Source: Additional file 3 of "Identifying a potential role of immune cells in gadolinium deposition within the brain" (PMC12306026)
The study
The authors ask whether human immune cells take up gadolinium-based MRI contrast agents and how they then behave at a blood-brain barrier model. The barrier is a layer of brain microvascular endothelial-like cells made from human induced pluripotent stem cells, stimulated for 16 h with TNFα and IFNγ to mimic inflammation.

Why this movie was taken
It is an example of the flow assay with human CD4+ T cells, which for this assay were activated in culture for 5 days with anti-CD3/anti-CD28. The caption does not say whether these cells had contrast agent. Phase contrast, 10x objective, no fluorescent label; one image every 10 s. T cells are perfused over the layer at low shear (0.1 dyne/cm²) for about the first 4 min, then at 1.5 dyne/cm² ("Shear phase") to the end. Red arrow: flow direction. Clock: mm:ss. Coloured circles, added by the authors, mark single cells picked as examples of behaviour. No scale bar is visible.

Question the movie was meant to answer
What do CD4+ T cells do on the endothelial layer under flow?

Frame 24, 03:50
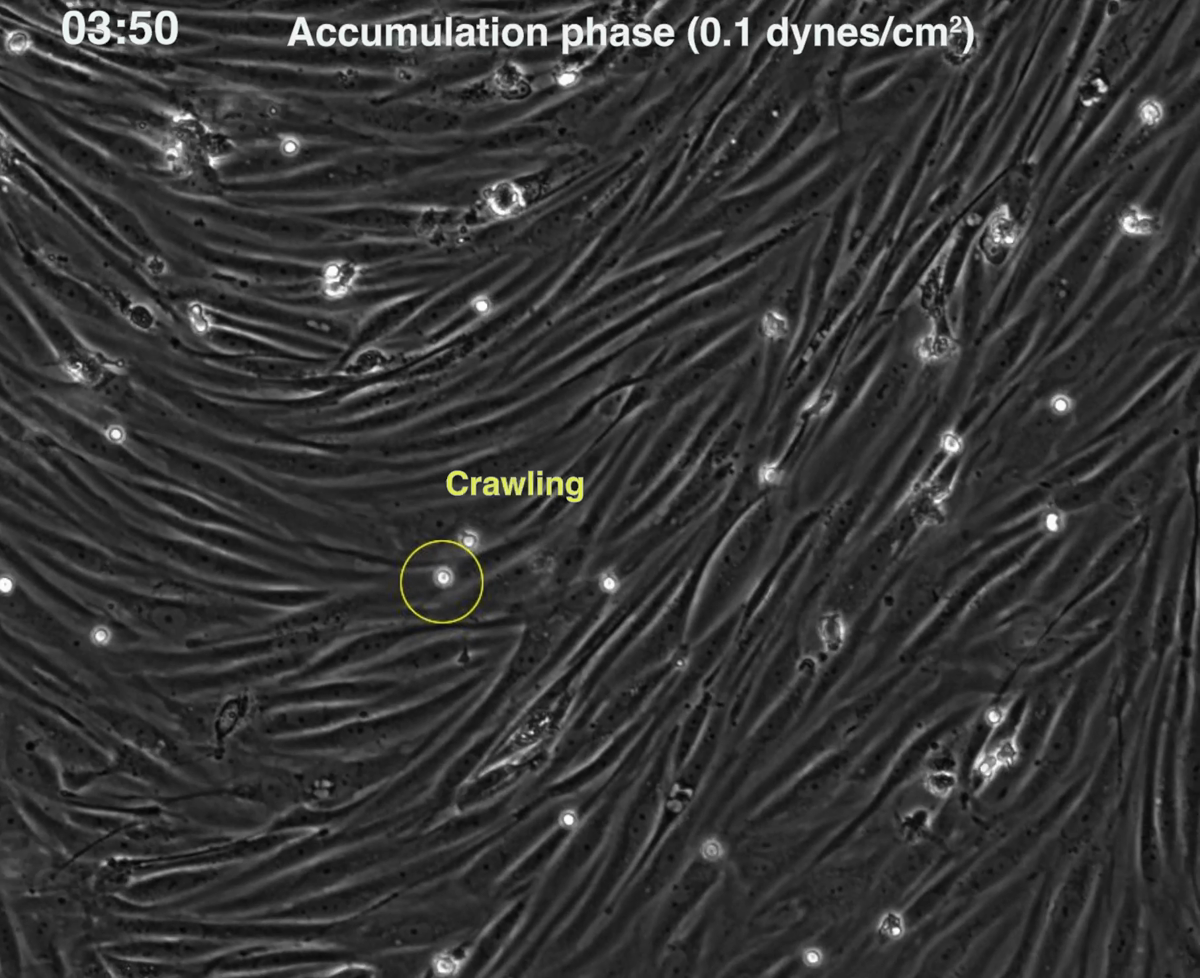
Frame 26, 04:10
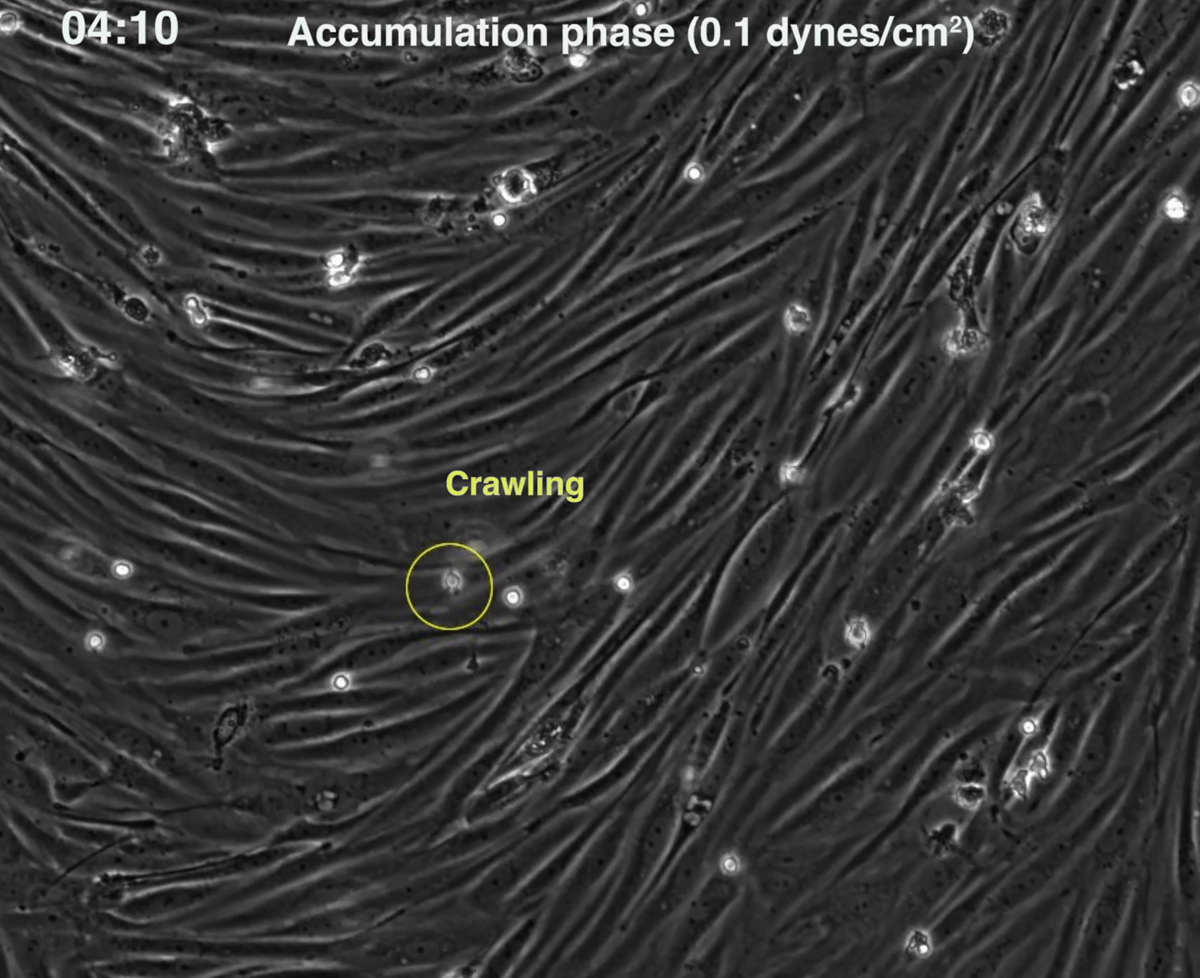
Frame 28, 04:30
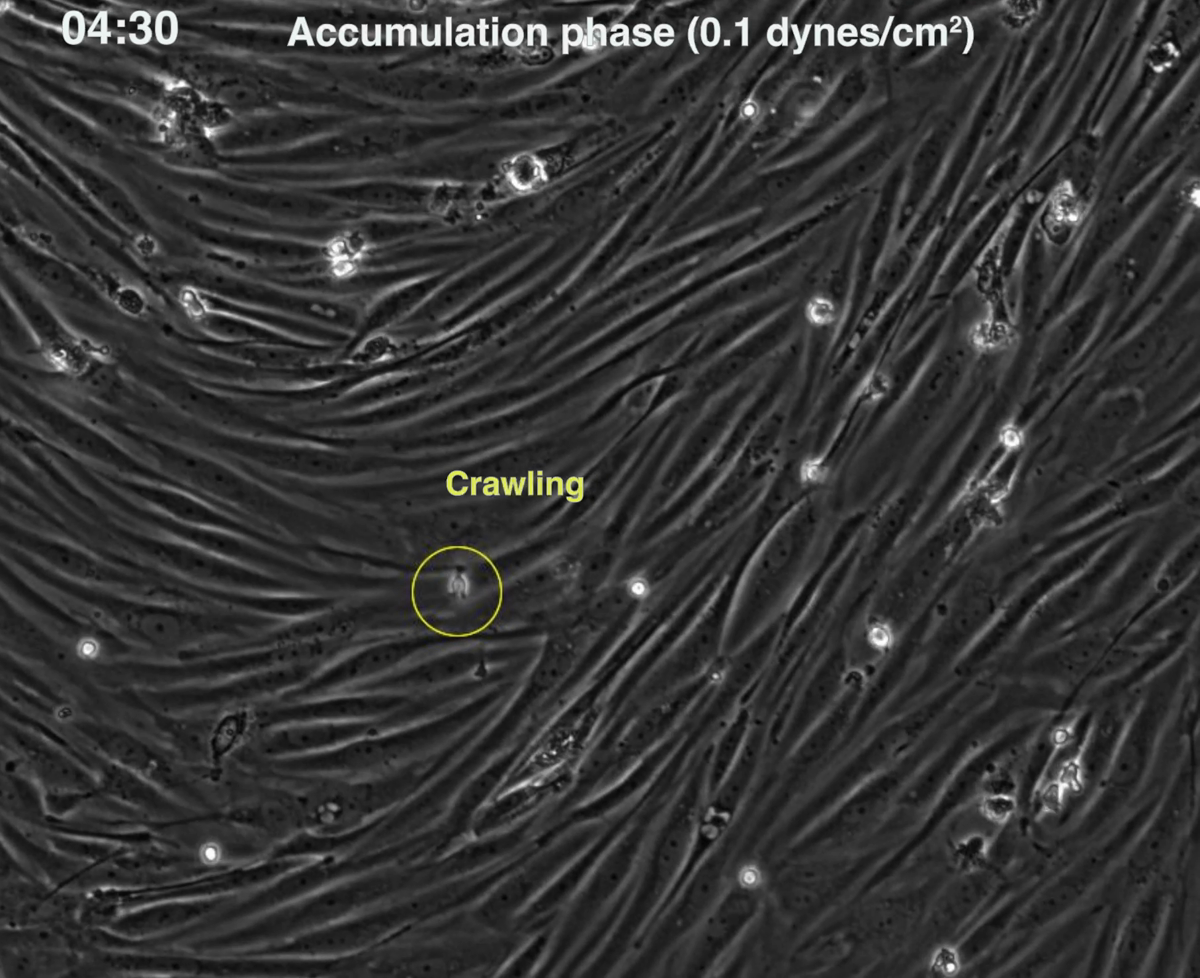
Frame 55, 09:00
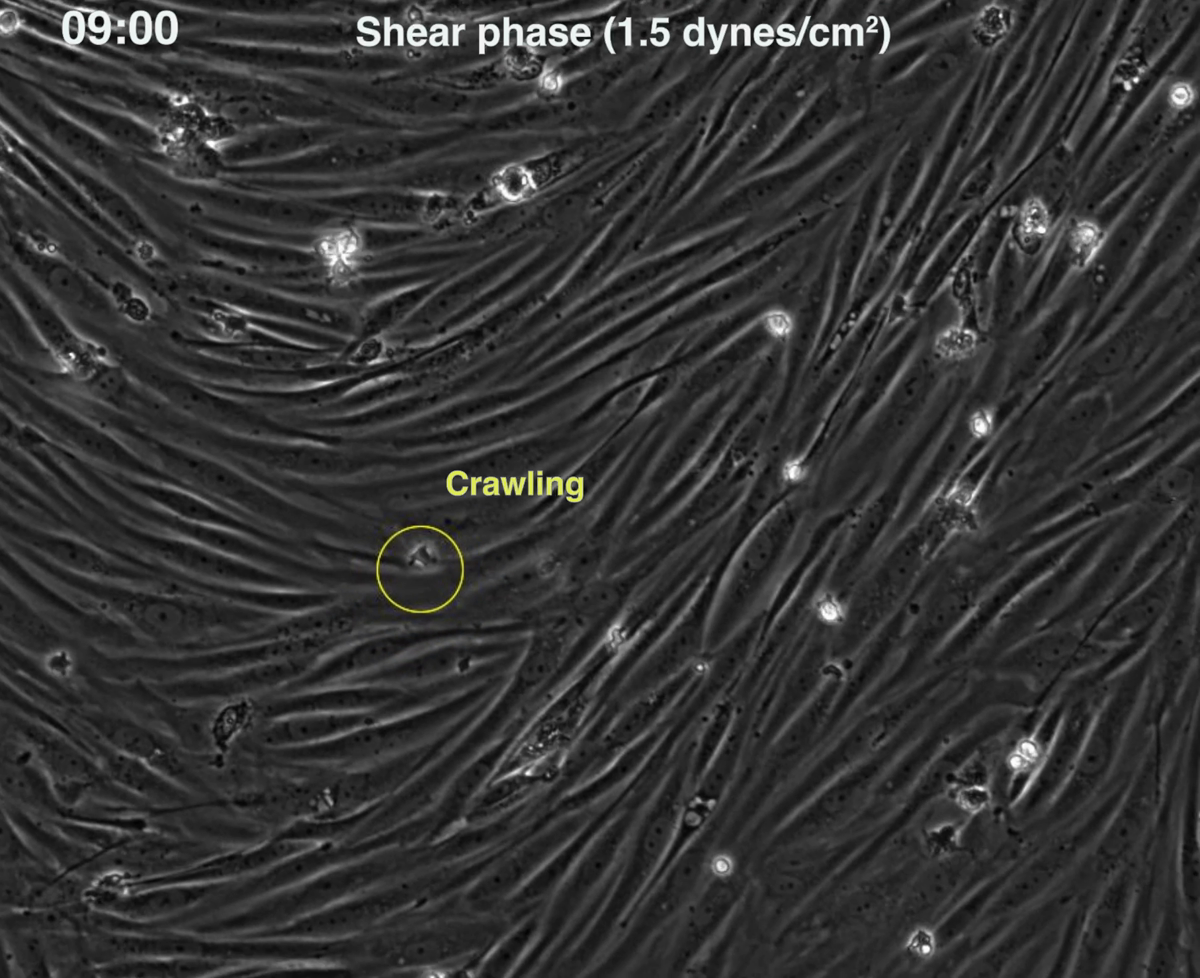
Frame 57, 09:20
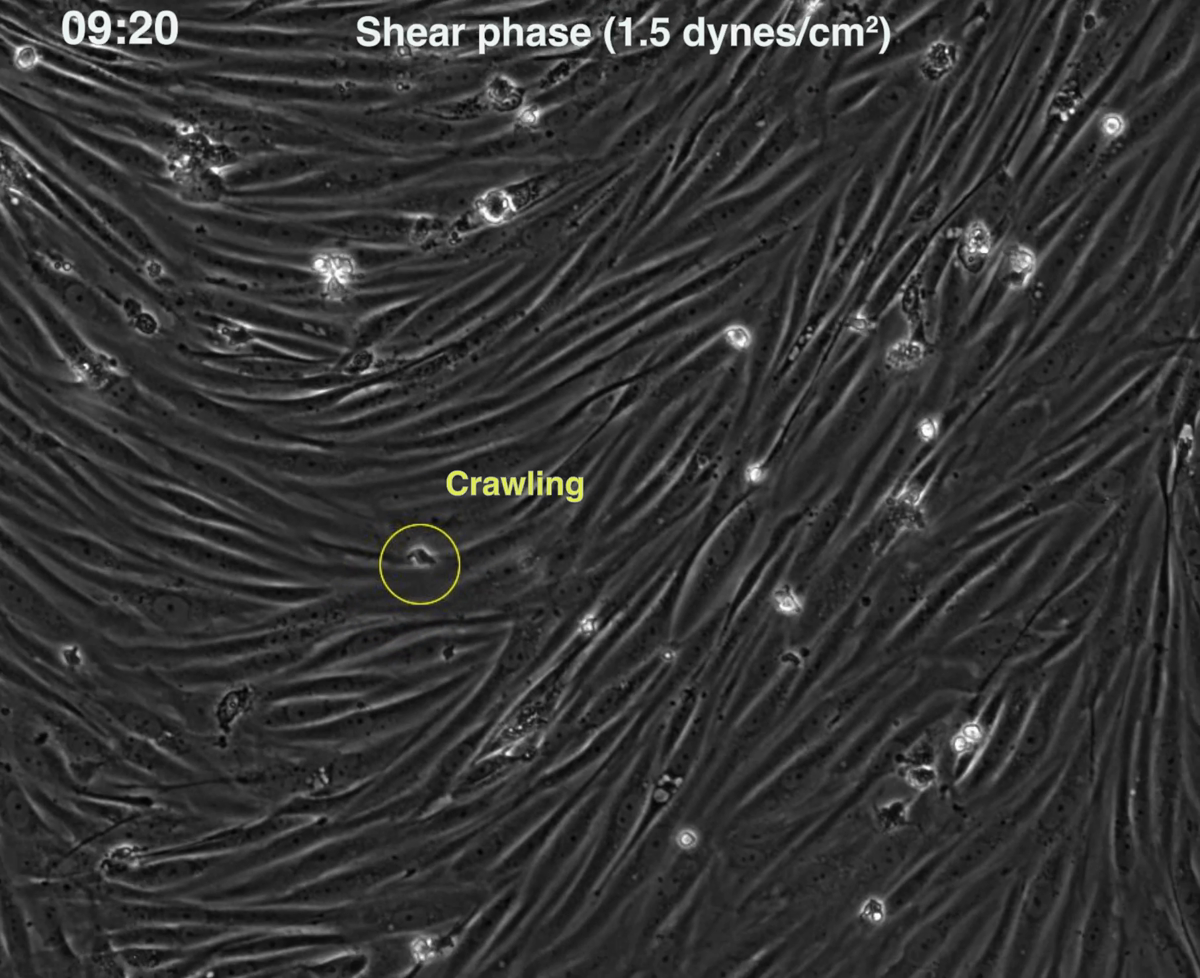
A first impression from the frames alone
Several attached T cells creep downstream after the shear step, then stop, dock or turn upstream. Seen: three separately attached T cells move with the flow soon after the change to 1.5 dyne/cm². The left-hand cell slides about one diameter and then holds. The circled cell moves about two diameters downstream, then turns across and against the flow. The clump also shifts downstream. Other held cells nearby barely move, so the shift is not a stage artefact. Inference: bonds may yield slowly (integrin turnover, membrane tether extension or cortical creep) until shear strengthens adhesion or polarity is set. Upstream crawling may therefore be a second stage and not the immediate response to shear.

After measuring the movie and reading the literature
Some round immune cells slip when flow rises
In one recording, when flow over a blood-vessel cell layer was raised 15-fold, five of six hand-picked round attached immune cells shifted downstream within 30 seconds and three of them then slowed to a near stop, but an independent recording did not show this for most of its cells.

The one available repeat is mostly against a general effect: 0 of 9 rule-selected objects in the independent recording moved 3 px or more downstream after the step, though two other round objects did. No test of cause was possible. In this recording, however, the shift itself is real.

Five of six hand-picked round cells moved 4-12 px downstream in the 30 s after the flow rose; the sixth and a fixed bead-like object did not. A shape rule picked the same five. The view does not zoom in frames 28-54 and the layer drifts at most 0.4 px by frame 34. Free cells stay unstreaked to frame 31 and attached cells start at frame 32, so the 05:00 label is right.

Three of the six slowed to a near stop, with time constants of 37-59 s; they moved a third to one cell width. A, B, E and G barely moved along the flow beforehand. F was already moving downstream, and E went back before crawling.

The circled cell does not belong with them. It was already spread with dark arms, sped up over two minutes and turned across flow, so it was crawling. Another spread cell crawled upstream before and through the step. Slip first and upstream later is therefore not the rule. The clump moved and slowed, but docking was not seen by frame 54.

The paper's four movies are two recordings, each issued under two cell-type names with different shear-label times. The cells may be PBMC rather than CD4+ T cells.

For A, B and G, drag-driven slip until adhesion holds is the best reading, about 60%. Timing, direction and slowing are seen; the yielding structure is not. Tilt of the cell body, short rolls, bond turnover and tether stretching cannot be separated at 10 s and 10x.

The passages and Fig. 5 of the paper report arrest counts and behaviour classes, not this shift; the legend of Fig. S6 lists the same kind of classes, and its image could not be opened. The nearest paper opened, PMC6527389, shows T cells moving downstream early and upstream later under constant flow; PMC10204262 shows direction depends on VCAM-1 versus ICAM-1. What is left is a shear step on held cells, in very few cells. A likely precedent could not be opened. I rate it a small new case of a known kind.

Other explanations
1. Active downstream crawling. For: fits the circled cell (spread, accelerating) and much of F. Against for A, B, G: round, start together, stop. About 15% for A, B, G; about 90% for the circled cell.

2. Body tilt or flattening that moves the bright centre, not the foot. For: G shifts only a third of a width; E returns as recoil might. Against: A moves a full width and stays there until about frame 51. About 20% for B, E and G; under 5% for A.

3. Stage, focus or zoom artefact. Against: drift at most 0.4 px by frame 34; bead-like object 0.1 px; D opposite. Under 2%.

4. Cells still rolling before firm arrest. For: F and the top cell were moving before the step. Against: A, B and G held for at least 90 s. About 5% for A, B, G.

5. Shear really rose at 04:00, as another edit of this recording is labelled. Against: unstreaked free cells to frame 31 and joint movement at 32. About 5%.

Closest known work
Nearest opened: PMC6527389 (passages read). Human CD4+ T cells under constant flow: some first move downstream on ICAM-1 and often turn upstream within 30 s; on VCAM-1 alone they move downstream before polarity is set. Left as new here: a shear step on cells already held, and a slowing downstream shift in 3 cells.

PMC10204262 (passages read): human Th1* cells crawl with flow on VCAM-1 and against it when ICAM-1 is present; alpha4beta1-VCAM-1 mediates shear-resistant arrest of CD4+ T cells at the barrier. Same field and assay type; differs in treating crawling, with no step slip in the passages read.

PMC3656870 (passages read): viscous membrane tethers anchored by alpha4beta1/VCAM-1 in THP-1 cells, by AFM. A candidate mechanism; no flow displacement.

PMC6970977 (passages read): T cells crawl with and against flow in inflamed vessels; no step slip in the passages read.

PMC8230032, PMC4928115 (abstracts only): neutrophil tethers; a forward microjump on tether breakage.

PMC2171310 (Alon 2005, adhesion strengthening under strain) could not be opened; from its title a likely precedent.

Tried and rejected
Tracking all bright maxima gave 112 objects, mostly texture and debris. Counting bright spots to tell PBMC from CD4 density failed: 79 before arrival, 85 at frame 67. Tracks of the clump and the top cell are unreliable because of the frame edge and caption. E and F do not fit a useful saturating curve. The first registration of the second recording gave no output and was redone. An objective selection rule was added: it agrees in this movie but not in the second. My first version claimed more generality than this allows and has been lowered. Searches for a slip or creep of leukocytes after a shear step found no report, in open papers only.

